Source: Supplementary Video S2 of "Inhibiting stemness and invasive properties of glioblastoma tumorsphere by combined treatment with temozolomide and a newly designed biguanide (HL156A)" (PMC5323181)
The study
The authors test HL156A, a newly designed biguanide derived from metformin, alone and with the standard chemotherapy drug temozolomide (TMZ), on tumorspheres grown from human glioblastoma cells and on mouse xenografts.

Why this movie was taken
It is part of the three-dimensional invasion assay. A single spheroid of GSC11 cells (patient-derived glioblastoma) is embedded between layers of collagen I gel in a microwell. The cells stably express GFP (green), which marks the cells themselves. In Video S2 the medium contains HL156A (15 µM) and TMZ (500 µM); Video S1 is the matching spheroid without drugs. Single panel, confocal GFP image, one frame every 15 min; the printed clock runs from 0 to 72 h (the legend says 65 h). Scale bar 100 µm.

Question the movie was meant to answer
How do the cells of the spheroid behave in the surrounding collagen over time under this condition, and how much area do they come to cover?

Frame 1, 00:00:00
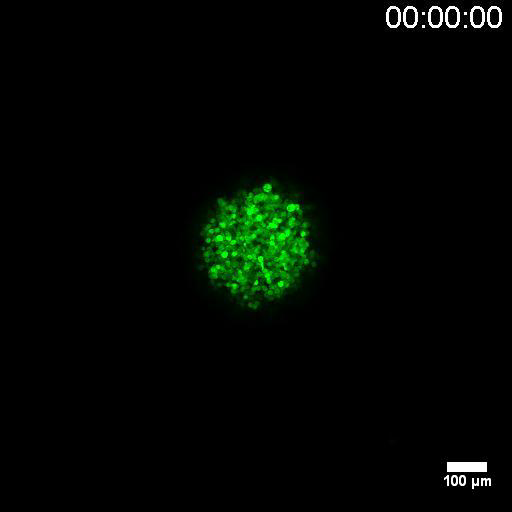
The system is a tumorsphere of GSC11 cells, patient-derived glioblastoma cells that hold together by cell-cell adhesion, embedded in collagen I. In other glioma work, cells leave such a sphere by extending protrusions, gripping fibres through integrins, contracting with actomyosin and squeezing through or cutting the matrix with proteases, all of which costs ATP. The experiment asks whether two drugs stop this. TMZ methylates DNA and acts mainly as cells replicate, so its damage usually takes a day or more to show. Biguanides such as metformin inhibit mitochondrial complex I and activate AMPK; HL156A presumably acts similarly. If this is instead the untreated control, the same escape machinery simply runs unopposed.

At time zero the sphere is compact and invasion has not begun. The GFP-filled cells form a roughly round mass about 300 µm across, and the surrounding collagen holds no clearly detached cells. Most cells are rounded, as expected where neighbours rather than fibres provide adhesion; one elongated cell or process lies within the mass, but no long protrusions reach into the gel. GFP differs between cells, probably through expression level and depth in the optical section, so a dim cell is not necessarily a dying one.

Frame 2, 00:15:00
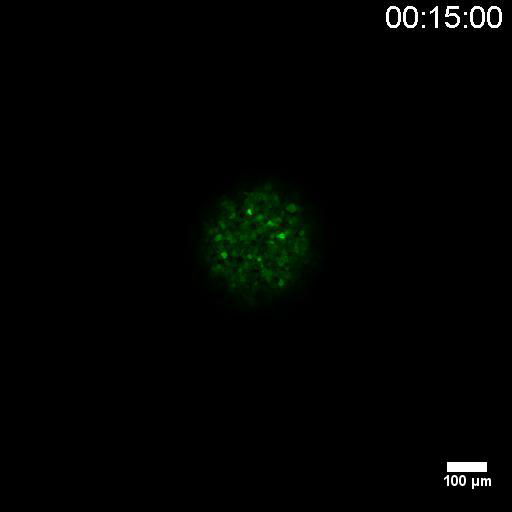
The tumorsphere keeps its organisation over these 15 minutes: the rounded GSC11 cells stay packed in a mass of about the same width, and no cell or long protrusion has visibly entered the collagen. Several recognisable cells, including one near the rim and the faint elongated one inside, hold their places, so cell-cell adhesion still appears to dominate.

GFP falls sharply across the whole sphere, but this probably does not report cell death. GFP is a stable protein, usually lasting many hours, so halted synthesis could not empty the cells this fast. Membrane rupture could, but it would have to strike nearly every cell at once. Because cells dim unequally and the bright cell at the rim almost vanishes, a shift in focal plane, perhaps with altered exposure, fits better. A drop in cytosolic pH can also quench some GFPs, but nothing here tests that. Neither drug's effect can be judged yet, and the apparent softening of the edge is not retraction.

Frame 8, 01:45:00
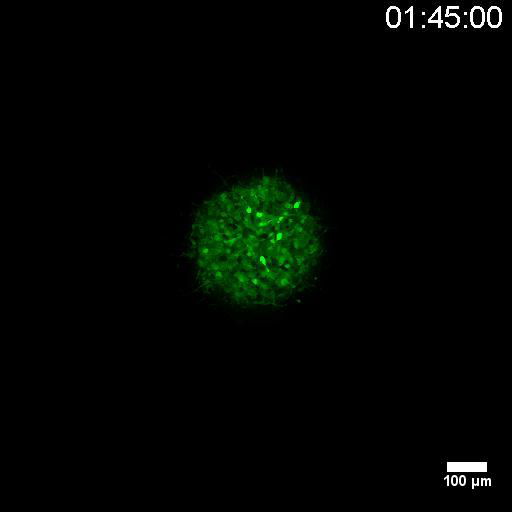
The GSC11 cells at the sphere's surface have begun probing the collagen: fine GFP-filled processes, some tens of micrometres long, fringe much of the rim from about 45 to 60 minutes onward, while the cell bodies stay in the mass. Actin assembly probably pushes these processes out and integrins test the fibres for grip. Refocusing helped reveal them, so their exact start is uncertain. A few specks lie just outside the rim, but they could be process tips or debris rather than escaped cells.

Inside the sphere, one bright cell migrates between its neighbours: compact until 00:30, it stretches toward the rim around 01:00-01:15 and is compact again by 01:30, about 45 µm farther out. That is extension, then retraction of the rear, within an hour. A second bright cell shows a tapering tail by 01:30-01:45, but an elongated cell lay there from the start, so its tail may simply be back in focus.

GFP returns across the sphere, which argues against the earlier dimming being cell death. The section's widening to about 320 µm is probably also mostly focal, since proliferation is too slow. If the drugs are present, they have not blocked protrusion or movement; glycolytic ATP may suffice, and TMZ damage is not yet expected.

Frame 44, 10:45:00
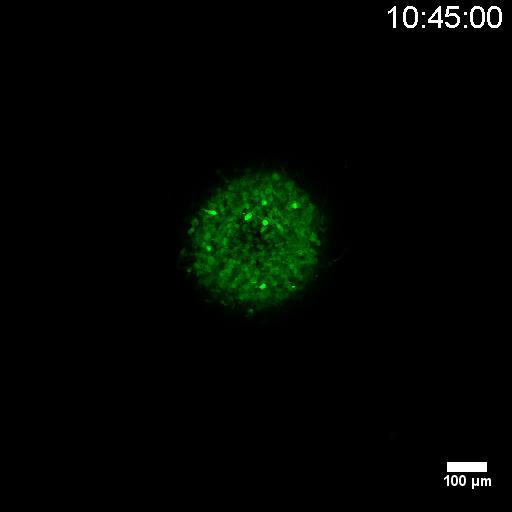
The tumorsphere is still in a probing phase: over nine hours its GSC11 cells have not spread outward as a front, and the mass remains about 320-330 µm across. Surface cells keep short processes in the collagen, and a few small rounded bodies now sit at or just beyond the rim, probably cells loosening from their neighbours. Faint streaks lie farther out, one roughly 40 µm from the edge; they could be the first escaping cells, but are too dim to be sure.

Inside, cells are clearly mobile. Bright cells change place and shape between observations, alternating between rounded and elongated, so adhesion holds the mass together without freezing it.

A GFP-poor centre appears by about 06:15, is clearest near 07:45 and later becomes less distinct. Deeper focus with light scattering could explain it, as could cells shifting away from the core; death from poor oxygen supply is possible but untested.

In the study's other spheroid, probably the untreated control, separate GFP-filled bodies already lie 50-110 µm out by 9-12 h, so escape here is comparatively slow. If the drugs are present, they leave motility inside the mass intact; one sphere of each kind cannot prove that they slow escape.

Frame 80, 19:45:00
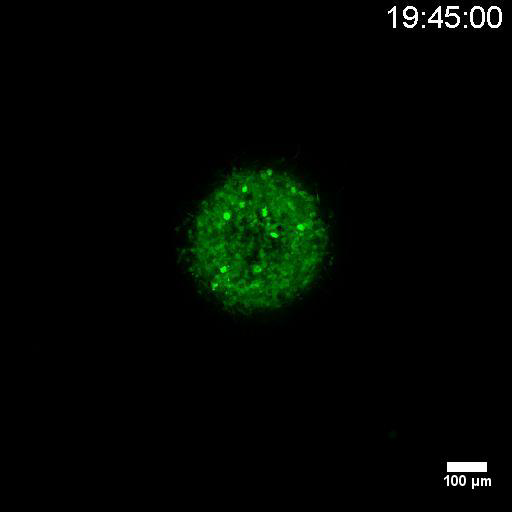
The tumorsphere is still holding together while its surface cells keep working on the collagen: nine hours on, the mass is only slightly wider, about 340 µm, and no invasive front has formed. Fine, mostly outward-pointing processes and small bodies now surround more of the rim, reaching a few tens of micrometres. The GSC11 cells therefore probably still assemble actin and grip fibres, but few cell bodies follow. The faint streaks I suspected were early escapers have not become a trail of invading cells.

Inside, bright cells keep changing place and shape. Two stretched out with tails near the rim around 15:15 but were no longer recognisable by 16:45. Compact, rounded bright cells are more frequent from 15:15; these could be rounding for mitosis, detaching or dying, or simply strong expressors entering the section. Specks beside one bright cell now hint at fragmentation, without proving apoptosis.

The GFP-poor core persists as patchy gaps, so it is not a momentary focus artefact, though scattering remains possible. Any TMZ effect is still unproven.

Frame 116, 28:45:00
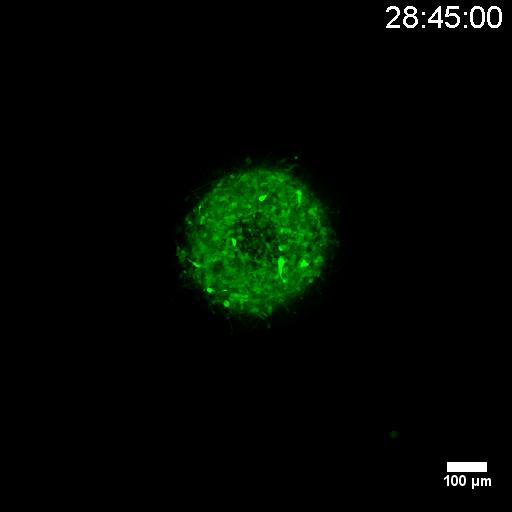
The GSC11 cells are still motile, but they work mainly within the tumorsphere: after another nine hours the mass is only slightly wider, roughly 350-360 µm, and no invasive front has formed. Compact bright cells predominate until about 22:45. From 25:45, elongated, tailed cells become more prominent, one about 60 µm long by 28:45, and different positions are occupied each time. Such shapes suggest polarised crawling between neighbours, although cells entering the section could contribute. This weakens my suggestion that the rounded cells signalled spreading death.

At the rim, an oblique strand recurs in the same region from about 22:45 and now has a small body near its tip, some 40 µm out. It is probably an invading cell or its process gripping collagen, but remains an exception.

The GFP-poor core becomes a clearer central zone by 27:15, even as GFP recovers elsewhere from a dip around 25:45. Light scattering, cell redistribution or core death could explain it. Beyond a day, any TMZ damage has not visibly stopped motility.

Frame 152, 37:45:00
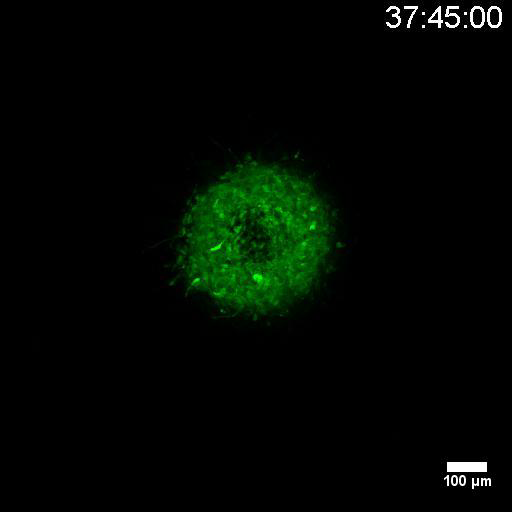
The GSC11 cells are now reaching much farther into the collagen, but their bodies still hardly follow: the mass is only slightly wider, about 360-370 µm, without an invasive front. Thin processes some 70-100 µm long appear on one flank and then another, around 30:15-31:45 and most strikingly near 34:45, and are shortened or lost later. This suggests exploratory extension and retraction, although drift out of the section could contribute. Grip, contraction or matrix cutting may limit body translocation more than protrusion does. The small body at the tip of the oblique strand has barely advanced in nine hours, so calling it an invading cell was premature.

Inside, the long bright cell can probably be followed for about 65 µm around the core, roughly 7 µm/h. Its process points ahead of the body until 33:15, indicating a leading process, before the cell becomes compact. This strengthens the case for crawling within the sphere.

The GFP-poor core persists, its cause unresolved. If the drugs are present, they have not abolished motility.

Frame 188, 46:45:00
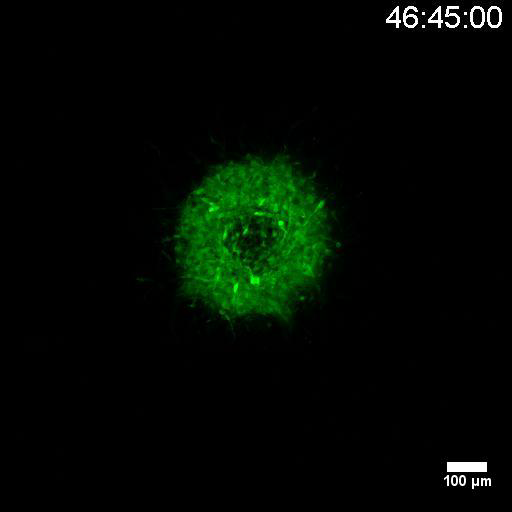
The GSC11 cells are still crawling inside the tumorsphere and reaching into the collagen, but most bodies remain in the mass, now about 370-400 µm across with no invasive front. One bright elongated cell travels about 100 µm to and around the core by 43:00, about 20 µm/h. The cell that earlier crawled around the core now stalls below it, moving only about 10 µm in nine hours, so individual cells switch between travel and rest. Near the rim two neighbours behave differently. A compact bright cell edges about 30 µm outward and fades after 44:15, while a spindle beside it crawls along the rim at roughly 10 µm/h until about 44:30, trailing a thin process, and then brightens. They are separate cells, not one repolarising.

Faint processes extend roughly 100 µm or more from the rim, most clearly from 43:45. Meanwhile, a small rounded body outside the sphere stays put for nine hours, so it is not an advancing invader and may be a stalled cell or fragment.

The GFP-poor core looks more sharply bounded by 46:45, about 100 µm wide, with cells and processes curving along its edge and some GFP inside. Redistribution around it is plausible; scattering or cell loss remains possible. If the drugs are present, nearly two days' exposure has not stopped motility.

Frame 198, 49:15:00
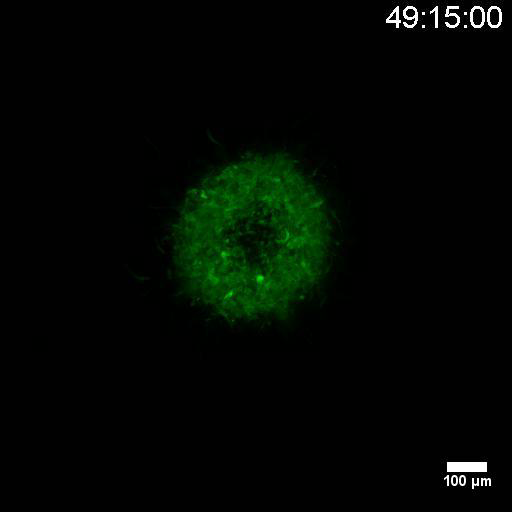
The GSC11 cells keep crawling within the tumorsphere, and their movement now looks stepwise. Beside the core, a bright cell holds a thin process along the core's edge while its body shifts little until about 48:45. By 49:15 it has become a crescent roughly 20 µm farther on. This fits a leading process gripping first and actomyosin then pulling the body forward. Nearer the rim, another cell elongates and moves some 20-25 µm outward. The cell below the core extends a process around 48:00 and withdraws it without relocating, so probing need not lead to travel. The spindle near the rim has stopped crawling and dims in place.

Curved, GFP-filled strands persist in the collagen beyond the rim and could be long processes or elongated cells that have left. The mass reaches about 380 by 410 µm without an invasive front.

The GFP-poor core widens from about 100 to 125 µm. Cells may be leaving it or dying, but a deeper section could contribute, because GFP declines gradually across the whole sphere at the same time. That general decline is likelier to be focus or exposure than death, since recognisable cells keep moving.

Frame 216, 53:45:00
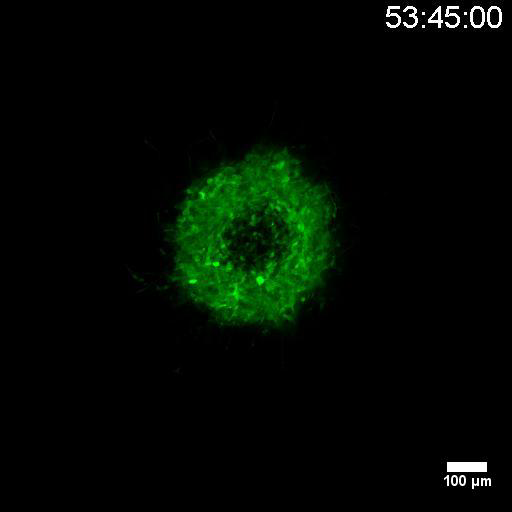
The GSC11 cells are still crawling and probing, while the tumorsphere opens up at its centre. The GFP-poor core widens from about 125 to 150 µm, and stays wide after GFP elsewhere recovers from its dip at about 51:30. Dimming alone therefore cannot explain it; cells moving outward or being lost would, though a changed section depth could contribute. Small compact bodies remain inside, and elongated profiles curve around it, again suggesting circumferential crawling.

Deep in the lower rim, a cell lays down a thin process roughly 80 µm long, parallel to the edge, by 50:45-51:30. At 52:15 a shorter, brighter body lies near one end, which fits a leading process followed by body translocation, though a cell entering the section could look alike. The crescent cell becomes compact beside the core and pauses until about 50:45, then moves some 25 µm along the edge by 52:15: another cycle of rest and travel.

Most bodies stay in a mass of about 390 by 430 µm, more lobed by 53:45, perhaps because cells shift outward locally. Faint processes reach about 100 µm into the collagen, and isolated specks lie more than 150 µm out. The specks could be escaped cells or process tips, but are too dim to tell.

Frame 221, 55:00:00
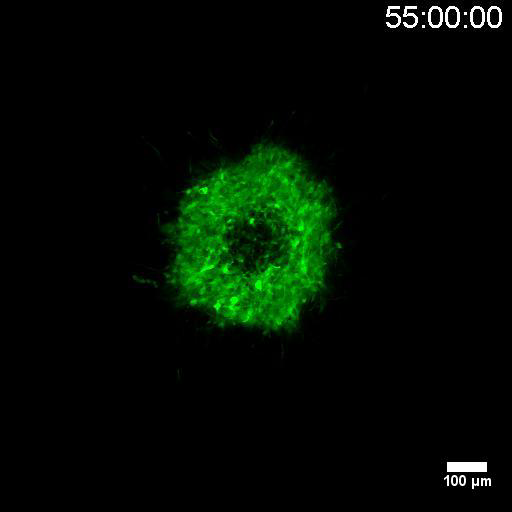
The GSC11 cells are still extending, compacting and crawling, while the mass keeps a coherent edge without an invasive front. Beside the core, a compact cell elongates and shifts about 20 µm toward the rim, while its brighter neighbour moves only about 10 µm. In the lower rim, a compact body occupies by 54:30 the place where a thin process lay earlier. This again fits process first, body second, though entry into the section could look alike. The cell next to it was already present and persists, so the pair is not evidence of division.

In the collagen, one isolated speck about 160 µm out persists and becomes a short streak pointing away from the sphere. It is near the limit of what the recording resolves, and its outline follows compression blocks, so it could be an escaped cell or just the tip of a process whose shaft is too dim to see. A wavy strand on the flank looks beaded by 55:00, perhaps from partial retraction or focus.

The mass now measures about 390-420 by 450-470 µm. GFP brightens broadly, probably optically, while the core stays GFP-poor and about 150 µm wide.

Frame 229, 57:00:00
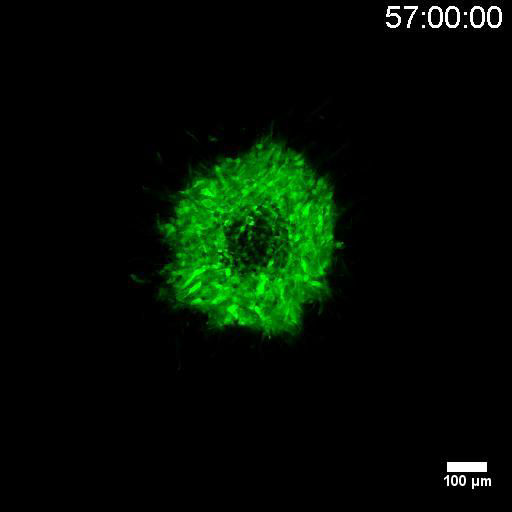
The GSC11 cells now look more stretched, and more of them lie in parallel, as if crawling along one another. In the lower flank, two neighbours lie side by side, each with a rounded body and a process toward the rim. The outer one is compact at 55:45, sends out a thin process by 56:00 that reaches roughly 70 µm by 56:30, and then draws its own body into a spindle by 56:45. The inner one slides about 20 µm outward along its process within an hour. Both fit a leading process followed by the body; sharper focus may exaggerate the elongation.

Outside the rim, the wavy strand loses its sphere-facing part while its outer end stays, which could be a cell pulling in its rear or the strand leaving focus. Another thin streak shortens into a compact body by 55:45. Neither travels clearly outward. The distant speck is joined to the rim by a faint shaft from about 56:00, so it is probably the tip of a very long process rather than an escaped cell.

The core stays GFP-poor, with small granular and ring-like profiles along its edge; these could be vacuolated or dying cells, though nothing here tests that. The mass gains about 20 µm along each axis in two hours, faster than before, though rising brightness may account for part of it. Its edge stays cohesive.

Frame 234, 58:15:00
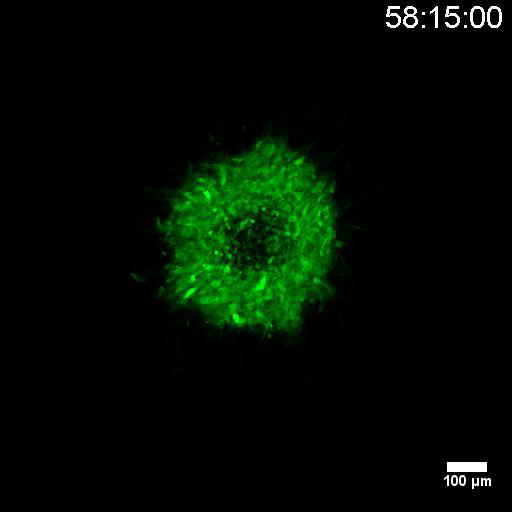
The GSC11 cells keep probing, but reach again outpaces body movement. In the lower flank, the outer of the two spindles extends a thin process about 30-40 µm toward the rim, longest around 57:30, and largely loses it by 58:15, while its body shifts only about 15 µm. This fits a protrusion that failed to gain enough grip to pull the cell forward. The companion cell slides a further 20 µm or so toward the rim. It keeps a process toward the core until 58:00, then appears as separate compact bodies, perhaps through retraction or partial loss from focus.

Near the lower rim, another cell rounds up and moves roughly 15 µm outward, without leaving the mass. Rounding could precede mitosis, but no division is seen.

The core remains GFP-poor with scattered small bodies. The streak outside the lower flank hardly moves, so it is not currently migrating, and no invasive front forms.

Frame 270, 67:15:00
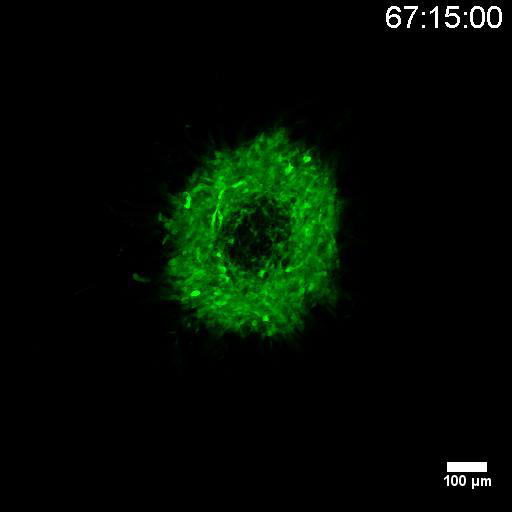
The tumorsphere is hollowing and still spreading slowly: over nine hours the covered area grows by about a tenth, and much of that gain is the GFP-poor core, which widens from about 145 to 180 µm and becomes more sharply bounded, with fine GFP-filled strands inside. Outward redistribution or cell loss would fit; scattering alone would not easily widen it so steadily.

The GSC11 cells keep migrating within the mass. The inner lower-flank cell changes direction: from about 60:45 it extends a thin process, over 60 µm long by 62:00, that runs along the flank instead of straight outward, and its body follows roughly 45 µm by 63:45. Beside the core, thin profiles appear by about 64:15 and become paired, branching processes up to roughly 90 µm long by 67:15, aligned with the core's edge, although cells entering the section could look similar.

Other cells pause. The outer spindle compacts by 61:15 and shifts only about 10 µm overall. Near the opposite rim, an elongated cell becomes compact by 62:45 and remains so. Hours of rounding exceed a typical mitosis; detachment, stalled division or stress are possible, but no division or fragmentation is resolved.

The streak in the collagen stays put, weakening its interpretation as an active invader. Meanwhile the study's other spheroid, probably the untreated control, has 20 or more separate bodies beyond 100 µm, so escape rather than motility differs.

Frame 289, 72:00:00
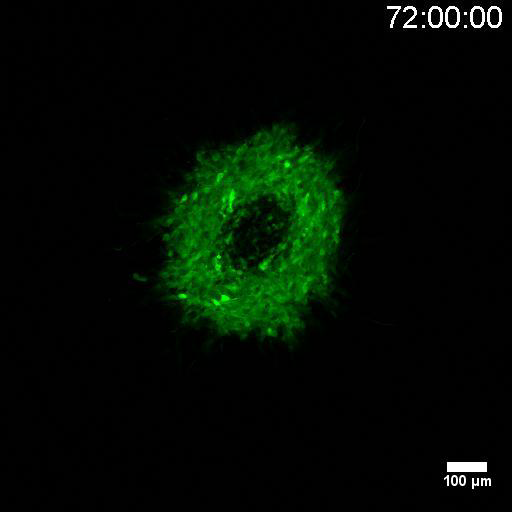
The GSC11 cells end the movie still motile, with one compact cell migrating steadily. In the lower flank, the cell that rounded up and stood still for hours moves about 30 µm toward the rim, roughly 7 µm/h, so it had kept its capacity to move. Its neighbours briefly spread branched processes around 71:15, then compact by 72:00. The paired processes beside the core shorten and give way to a thicker body about 30 µm along the edge, perhaps by retraction and body advance, or a change of section.

Near the upper flank, a cell elongates by 69:30, appears as two small bodies at 70:30, then dims; division, fragmentation or loss from focus are all possible.

The core keeps its GFP-poor state, its cause still unresolved. Faint filaments reach roughly 150 µm into the collagen, but the streak outside stays put. The mass now spans about 430-450 by 510-550 µm, at least twice its starting area, spreading cohesively. The study's other spheroid, probably the untreated control, ends with a mass of similar area but some 20 separate bodies more than 100 µm out, the farthest beyond 300 µm. If drugs act here, they restrain single-cell escape more than cohesive spreading.

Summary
GSC11 cells in a tumorsphere balance adhesion to their neighbours against grip on the surrounding collagen. At 0 h the cells are mostly rounded in a compact mass about 300 µm across. Surface cells send fine processes into the gel within the first two hours, while inside one bright cell already moves about 45 µm toward the rim. By 19:45 small bodies and processes fringe the rim, but few cell bodies follow. From about 30 h processes reach 70-100 µm, later about 150 µm. Inside, tracked cells crawl at roughly 7-20 µm/h, often with a process leading the body, and alternate between travel and rest: one cell crawls about 70 µm around the core, then stalls for many hours. A GFP-poor core is about 100 µm wide at 46:45, 150 µm by 53:45 and 170-180 µm at the end. By 57:00 many cells are elongated and locally parallel. The mass ends at 72:00 about 450 by 540 µm, having advanced slowly and cohesively. Convincing single-cell escape was rare.

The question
The cells stay together, probe the collagen and spread mainly as a cohesive, increasingly lobed mass. Including the core, the covered area is about 0.07 mm² at 0 h, 0.085 at 01:45 once focus settles, 0.10 at 19:45, 0.13 at 46:45, 0.165 at 57:00 and 0.19 at 72:00: 2.3-fold from the settled section, nearer 2.8-fold from the first frame. These come from one optical section, so focus, brightness and flattening affect them, and faint outlying processes are excluded.

The study's other spheroid gives a comparison. It starts larger, about 0.11 mm², reaches 0.20 by 57 h and ends near 0.18-0.19, so its cohesive mass does not spread more. What differs is dispersal: by the same detection it has separate GFP bodies 50-110 µm out by 9-12 h, and some 20-30 beyond 100 µm after 55 h, the farthest about 340 µm, against none or one here. It is not brighter late on, so brightness does not explain this. The pattern fits the legends' dispersed infiltration without drugs and inhibited infiltration with them, making this probably the HL156A plus TMZ movie. On that reading the drugs mainly restrain single-cell escape, while protrusion, crawling inside the mass and cohesive spreading continue. In related glioblastoma tumorspheres, another biguanide with gossypol, alone or with TMZ, also reduced invasion into matrix (PMC7827959). This remains one sphere of each kind, of different starting size, with identities inferred from file and appearance.

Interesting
1. The core becomes GFP-poor, its signal falling to about a fifth of the outer layer's, with granular bodies inside. The other spheroid, of similar final radius, shows only small gaps, mostly after 46 h. Scattering alone is therefore less likely, though section depths may differ. Central death or outward redistribution would fit. Oxygen lack is not the obvious cause if the biguanide works, since metformin and phenformin lower oxygen use and shrink hypoxic zones in some spheroids but not others (PMC6178882); energy stress is a guess. Viability and hypoxia dyes, cleaved-caspase staining and cleared-tissue imaging would separate these.

2. The edge advances only about 1-2 µm/h, while tracked inner cells moved several times faster and processes reached far beyond the edge. Adhesion, grip or matrix resistance, rather than motility, may limit exit. My confidence is moderate, as tracking used single sections. Nuclear-labelled 3D tracking, with protease inhibition, softer collagen or cadherin blocking, would test it.

3. Cells change from mostly rounded at 0 h to elongated and locally aligned by 57:00, as the mass also lengthens along one axis. Cells may be aligning collagen and following it, or spreading along the interface between gel layers. The shape change is fairly clear, but its cause is a guess. Collagen reflection imaging, side views and myosin inhibition would help.

